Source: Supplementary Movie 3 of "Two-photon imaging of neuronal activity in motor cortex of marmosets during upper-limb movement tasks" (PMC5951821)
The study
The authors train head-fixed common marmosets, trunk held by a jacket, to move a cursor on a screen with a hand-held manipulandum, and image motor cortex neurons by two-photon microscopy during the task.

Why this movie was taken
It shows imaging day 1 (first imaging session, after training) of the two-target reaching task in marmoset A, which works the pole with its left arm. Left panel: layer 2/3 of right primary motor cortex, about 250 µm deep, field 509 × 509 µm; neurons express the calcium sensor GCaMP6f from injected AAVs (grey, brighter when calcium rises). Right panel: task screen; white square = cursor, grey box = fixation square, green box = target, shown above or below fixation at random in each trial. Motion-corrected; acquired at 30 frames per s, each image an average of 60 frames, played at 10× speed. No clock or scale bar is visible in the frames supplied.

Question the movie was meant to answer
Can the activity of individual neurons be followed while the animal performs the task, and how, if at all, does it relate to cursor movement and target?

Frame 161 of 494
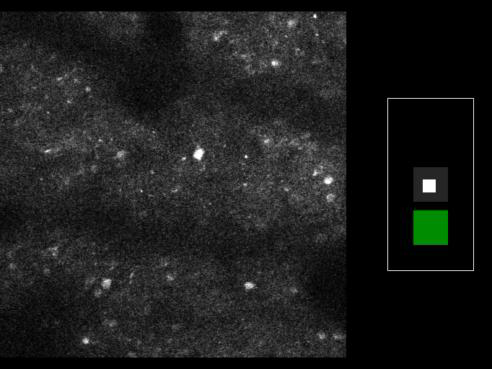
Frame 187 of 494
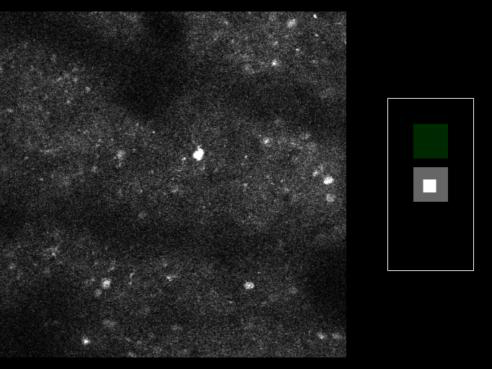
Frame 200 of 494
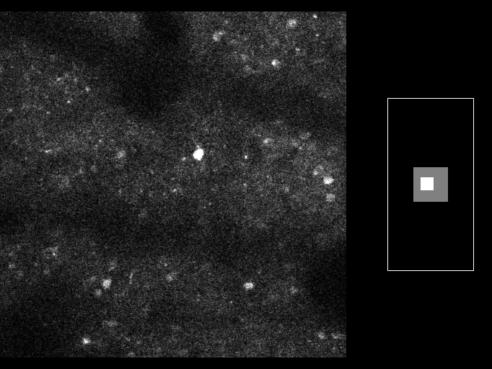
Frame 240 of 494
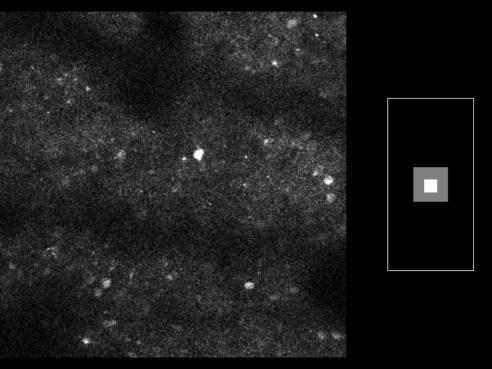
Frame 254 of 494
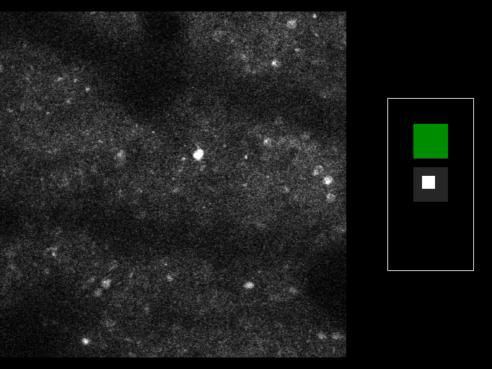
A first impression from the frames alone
One neuron follows the executed downward reach, not the lower target. Seen: the neuron rises on all four completed downward reaches (137-147, 163-177, 320-332, 408-419). It is dark on the last five upward reaches, and on three later trials where a lower target is shown but the arm moves up (369-375, 456-459, 479-490). It also stays dark on a downward approach that stops at the target edge (345-350). Inference: it signals completing the reach, holding low or limb feedback, rather than the visual cue or the start of a downward movement. Depth shifts of similar size during the first upward reach left it almost dark, so focus alone is a poor explanation.

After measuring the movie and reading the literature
A motor cortex neuron that prefers downward pulls
One marmoset motor-cortex cell lit up on 13 of 15 completed arm movements that pulled the cursor down and, at most weakly, on 1 of 13 upward ones, but failed trials do not show whether it follows the movement or the cue, and the paper already plots this same cell as 'Neuron 1'.

The test the claim most needs, trials where target and movement disagree, does not settle it. Downward errors under the upper target drive the cell in 1 of 2 cases, and lower-target failures in 1 of 6 (P = 0.46). What holds is simpler: this cell responds on 13 of 15 completed downward reaches over two days, and on 0 of 13 upward reaches (1 of 13 at a lower threshold).

Every statement the first reader made about frames 137-494 checks out: four of four completed downward reaches brighten by 83-189%, the last five upward reaches stay near baseline, and the named lower-target failures are dark. But the first 136 frames were left out. There, with the upper target shown, a wrong downward movement drives the cell (1.09), which helps the claim. With the lower target shown, a purely upward movement drives it as strongly (1.06), beginning before the cursor visibly moves, which hurts it. It is also bright at frames 1-4 with the cursor high and moderately bright (0.47) around one return.

Day 10 repeats the preference in the same cell: 9 of 11 down, 0 of 7 up. Two full downward reaches are silent, including the deepest, and a downward error gives almost nothing. Ten of ten clean downward returns to fixation are dark, so downward displacement alone is not enough.

Focus is the main remaining worry. On day 1 each of the four reaches shifts the image, and on day 10 an image-displacement score explains more of the cell's variance than cursor depth does (69% against 57%). That score may include co-active cells. Against focus as the cause, an equal shift on the first upward reach left the cell at 0.30, and two day-10 reaches with similar shifts gave 1.18 and 0.14. A partial contribution is plausible.

The paper already shows this neuron. It is 'Neuron 1' in Fig. 7; Fig. 7b prints this very stretch, exceptions included, and Fig. 7c its preference for the lower target (target 1 is drawn below in Fig. 4a). The authors interpret such cells as preferring a movement direction, perhaps pulling. They did not analyse error-trial selectivity, and said so to a reviewer. Direction-biased layer 2/3 cells and movement-locked rather than cue-locked signals are known elsewhere.

Seen: a direction preference in one cell of one animal. Untested: whether it reflects execution, intention, holding low or feedback.

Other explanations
1. Focal-plane shift with the pull: as the main cause about 12%. For: displacement is movement-locked, explains 46% and 69% of ring variance (more than cursor depth on day 10), and one of two silent reaches shows almost none. The displacement axis was built from frames in which the ring is active and may include co-active cells, so this is not clean. Against: equal displacement on the first upward reach with ring 0.30; frames 281 and 471 displaced alike with ring 1.18 and 0.14; ring lags displacement by about 1 frame; sharp unaveraged transients. A contribution of 0.2-0.3 dF/F is plausible (inferred).
2. Response to the lower target itself: about 5%. For: 46-58. Against: 5 of 6 lower-target failures dark, 1.09 under the upper target.
3. Reward: about 2%. Rewarded upward reaches are dark; unrewarded 56-64 and 89-96 respond.
4. Limb feedback or low-position signal: not excluded, about 20% within the main explanation. For: on successful trials the denoised activity follows movement onset by about 0.4 s. Against: the rise precedes visible cursor motion on both responding error trials; two low holds are silent; downward returns are dark.
5. Intended rather than executed pull: about 25% within the main explanation. Fits 46-58; does not fit five dark lower-target failures unless no pull was planned.

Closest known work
PMC5951821 (opened; the source, nearest): same neuron, trace and direction preference. Left as new: only the trial-by-trial comparison on failed trials, which is inconclusive.
PMC9620742 (opened): mouse push/pull task; about 58% of layer 2/3 motor-cortex neurons biased to push or pull. Same kind of cell; different species, and no target-against-wrong-movement comparison in the passages read.
PMC8211867 (opened): macaque motor-cortex processes; 31% of ROIs tuned to reach direction, 1.3% time-locked to the target cue. Movement rather than cue, at population level; mainly processes rather than cell bodies.
PMC10097678 (opened): passive forelimb displacement evokes proprioceptive responses reaching mouse motor cortex; relevant to the feedback rival.
PMC12448896 (search result only): rat M1 neurons on successful and failed grasps.

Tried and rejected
Residual xy motion: SD <= 0.11 px, rejected. Neuropil: surrounding annulus changes by at most about 0.2, rejected. Pure z-shift: weakened, not eliminated; displacement explains more ring variance than cursor depth on day 10. Failed-trial cue-against-movement test: P = 0.46, no separation. Window deconvolution recovered the same day-1 events but depends on an assumed decay, so not used for latency. White-threshold cursor detection dropped fast frames and was replaced by edge tracking and kymographs; the target's edge leaks into that trace on upper-target trials, so the 55-62 and 88-95 frames were viewed directly. In the day-10 list of returns, frame 75 was left out because it falls on a decaying transient, as were day-1 frames 2, 11, 60 and 123.

